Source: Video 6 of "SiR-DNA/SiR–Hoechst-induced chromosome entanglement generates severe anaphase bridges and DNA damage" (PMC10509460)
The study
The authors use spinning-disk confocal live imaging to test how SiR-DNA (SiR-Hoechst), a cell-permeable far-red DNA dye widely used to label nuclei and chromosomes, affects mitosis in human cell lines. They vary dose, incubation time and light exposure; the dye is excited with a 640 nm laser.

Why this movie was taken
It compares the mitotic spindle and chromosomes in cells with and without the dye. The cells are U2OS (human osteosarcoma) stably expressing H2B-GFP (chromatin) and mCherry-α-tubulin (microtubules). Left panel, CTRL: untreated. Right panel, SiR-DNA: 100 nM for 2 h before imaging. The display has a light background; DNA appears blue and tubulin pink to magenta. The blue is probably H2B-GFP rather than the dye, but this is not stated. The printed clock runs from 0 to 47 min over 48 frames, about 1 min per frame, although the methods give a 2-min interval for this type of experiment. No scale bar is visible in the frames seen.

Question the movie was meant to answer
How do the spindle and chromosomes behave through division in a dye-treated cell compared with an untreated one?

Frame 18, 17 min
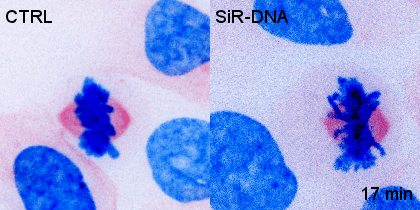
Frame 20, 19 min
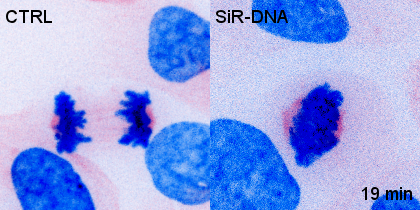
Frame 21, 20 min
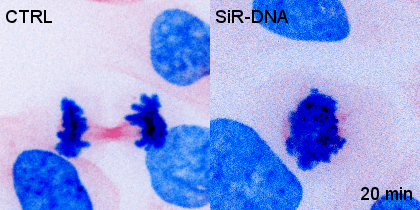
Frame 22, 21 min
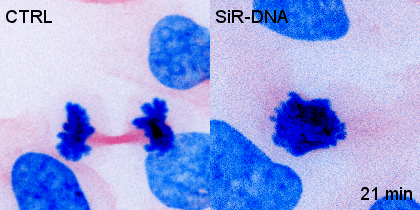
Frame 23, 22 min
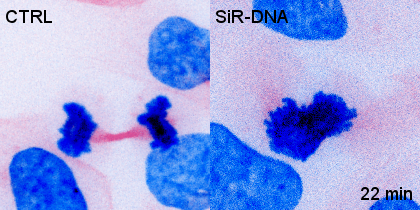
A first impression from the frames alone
Splayed arms collapse into one compact mass within a minute, before any sister gap opens. Seen: at 18 min many individual arms project from the plate. At 19 min almost none do, and the chromatin is a single lumpy mass. In the control, arms stay individually visible at 18-20 min as sets separate. Known: at mitotic exit Ki-67 switches from keeping chromosomes apart to clustering them. Inference: clustering or anaphase arm compaction may begin on schedule around still-joined sisters, gluing the tangle together. Strong clustering could then worsen segregation instead of merely following from failed resolution. Poleward pulling that reels in the arms is the simpler alternative.

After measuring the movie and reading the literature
Chromosome arms draw in as anaphase begins
In a dye-treated dividing cell the chromosome arms stop sticking out between two consecutive frames, but the chromatin broadens along the spindle at the same moment and centromere images of other treated cells show sisters parting before the arms are gone, so this looks like an ordinary start of anaphase on tangled arms; what pulls the arms in was not tested.

What was not tested comes first: this cell has no kinetochore marker or z-data, and nothing in the paper manipulates Ki-67. The cause of the arm draw-in is therefore inferred.

Just before anaphase the dye-treated U2OS cell has a plate bristling with arms; in the next frame they are gone. That is real in this one cell: the arm fraction falls from 23% to 6% and solidity rises from 0.63 to 0.90. The interval is printed as one minute but is probably two (Methods; Fig 3B).

The mass does not compact. Its area rises 6% and its core widens along the spindle from 24 to 35, then 40 and 45 pixels. No gap is visible, but Fig 3B labels this frame anaphase onset, shows a shoulder on its DNA profile, and two peaks at the next. The abruptness is partly suspect, because the whole spindle shifts 40 pixels in that interval while neighbours hardly move.

Treated cells in 5 of 5 other movies also lose their arms around anaphase entry, over several frames. The timing is mixed. Of four treated cells measured, two lose arms as the chromatin widens (Videos 6 and 2). In Video 1 the arms draw in one or two frames before widening, and in Video 5 the area falls 27% with little change in width. Those two cells count against a simple 'arms go as sisters part' account. But the untreated Video 1 cell also draws in, narrows from 36 to 32 pixels, widens to 48 and then separates cleanly. Drawing in is therefore part of normal anaphase entry and does not by itself make bridges.

The proposed cause, early clustering around joined sisters, predicts arm collapse before kinetochores part. In 2 of 2 published CENP-A sequences the centromeres form two bands while the DNA is still one plate. In the one with long splayed arms, Fig S2, the centromeres are apart at 4 min with arms still out; the mass is smooth at 12 min. The first reader named this as a refuter. It comes from other treated U2OS cells, not this one.

The best explanation is the reader's simpler alternative, at about 75%: outward push on arms ends, kinetochores move poleward, and entangled arms trail and fill the middle. Later clustering may still tighten the bridge, as Video 5 hints; the Ki-67 review read places clustering after chromatid migration.

The source paper shows these frames and the centromere order without remarking on arms. The finding is largely ordinary.

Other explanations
1. Early Ki-67 clustering or anaphase compaction gluing joined sisters (about 8% as main cause; not tested). FOR: V1 SiR arms draw in before visible widening; V5 area falls 2889 -> 2097 px from 40 to 48 min (width 53 -> 51 px); V6 dark fraction rises at frames 22-23; Ki-67 becomes less mobile and is dephosphorylated in anaphase. AGAINST: V1 untreated control draws in likewise and then separates cleanly; V6 area rises; in Fig S2 centromeres part before the arms are gone, which is the first reader's own refuter; the review places coalescence after chromatid migration.
2. Tilt, refocus or lost time between frames 19 and 20 (about 12% as main cause; may add to the abruptness). FOR: 40-px spindle jump in one interval; gradual loss elsewhere. AGAINST: arms do not return, widening continues, tubulin is still seen on both sides at frame 20. No z-data to settle it.
3. Display saturation: unlikely, the same display shows arms clearly in frames 15-19.

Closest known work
Nearest opened: PMC10509460 (source): shows the frames and, in 2 of 2 CENP-A sequences, centromeres parting while arms stay joined; does not comment on loss of projecting arms. That unremarked shape change is all that is left, and it is a description. 
PMC8786303 (Ki-67 review, passages opened): clustering at mitotic exit after chromatid migration; no dye or joined sisters. 
Not opened, search abstracts only: PMC9302971 (KIF22 mutants, anaphase inactivation; fits loss of outward push), PMC11346515 (EM of RPE1 chromosomes, concentration about constant metaphase to early anaphase), PMC4686863 (ICRF-193 with PICH loss, sister non-disjunction), PMC5962532 (SiR-Hoechst DNA damage).

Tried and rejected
Area-based compaction: rejected in V6 (area up), but V5 goes the other way. First segmentation was contaminated by neighbouring nuclei and the clock; replaced by a check. Stage shift: neighbours moved a few pixels at most against 40 px for the plate. Duplicate frames: none. V3 and V4 SiR segmentation failed, so by eye only; V3 and V5 control numbers were cut off in the output and are not used. Fig 3B frame identity judged by eye. Cannot be run here: kinetochore order in this cell, 3D tilt, Ki-67 mutant.

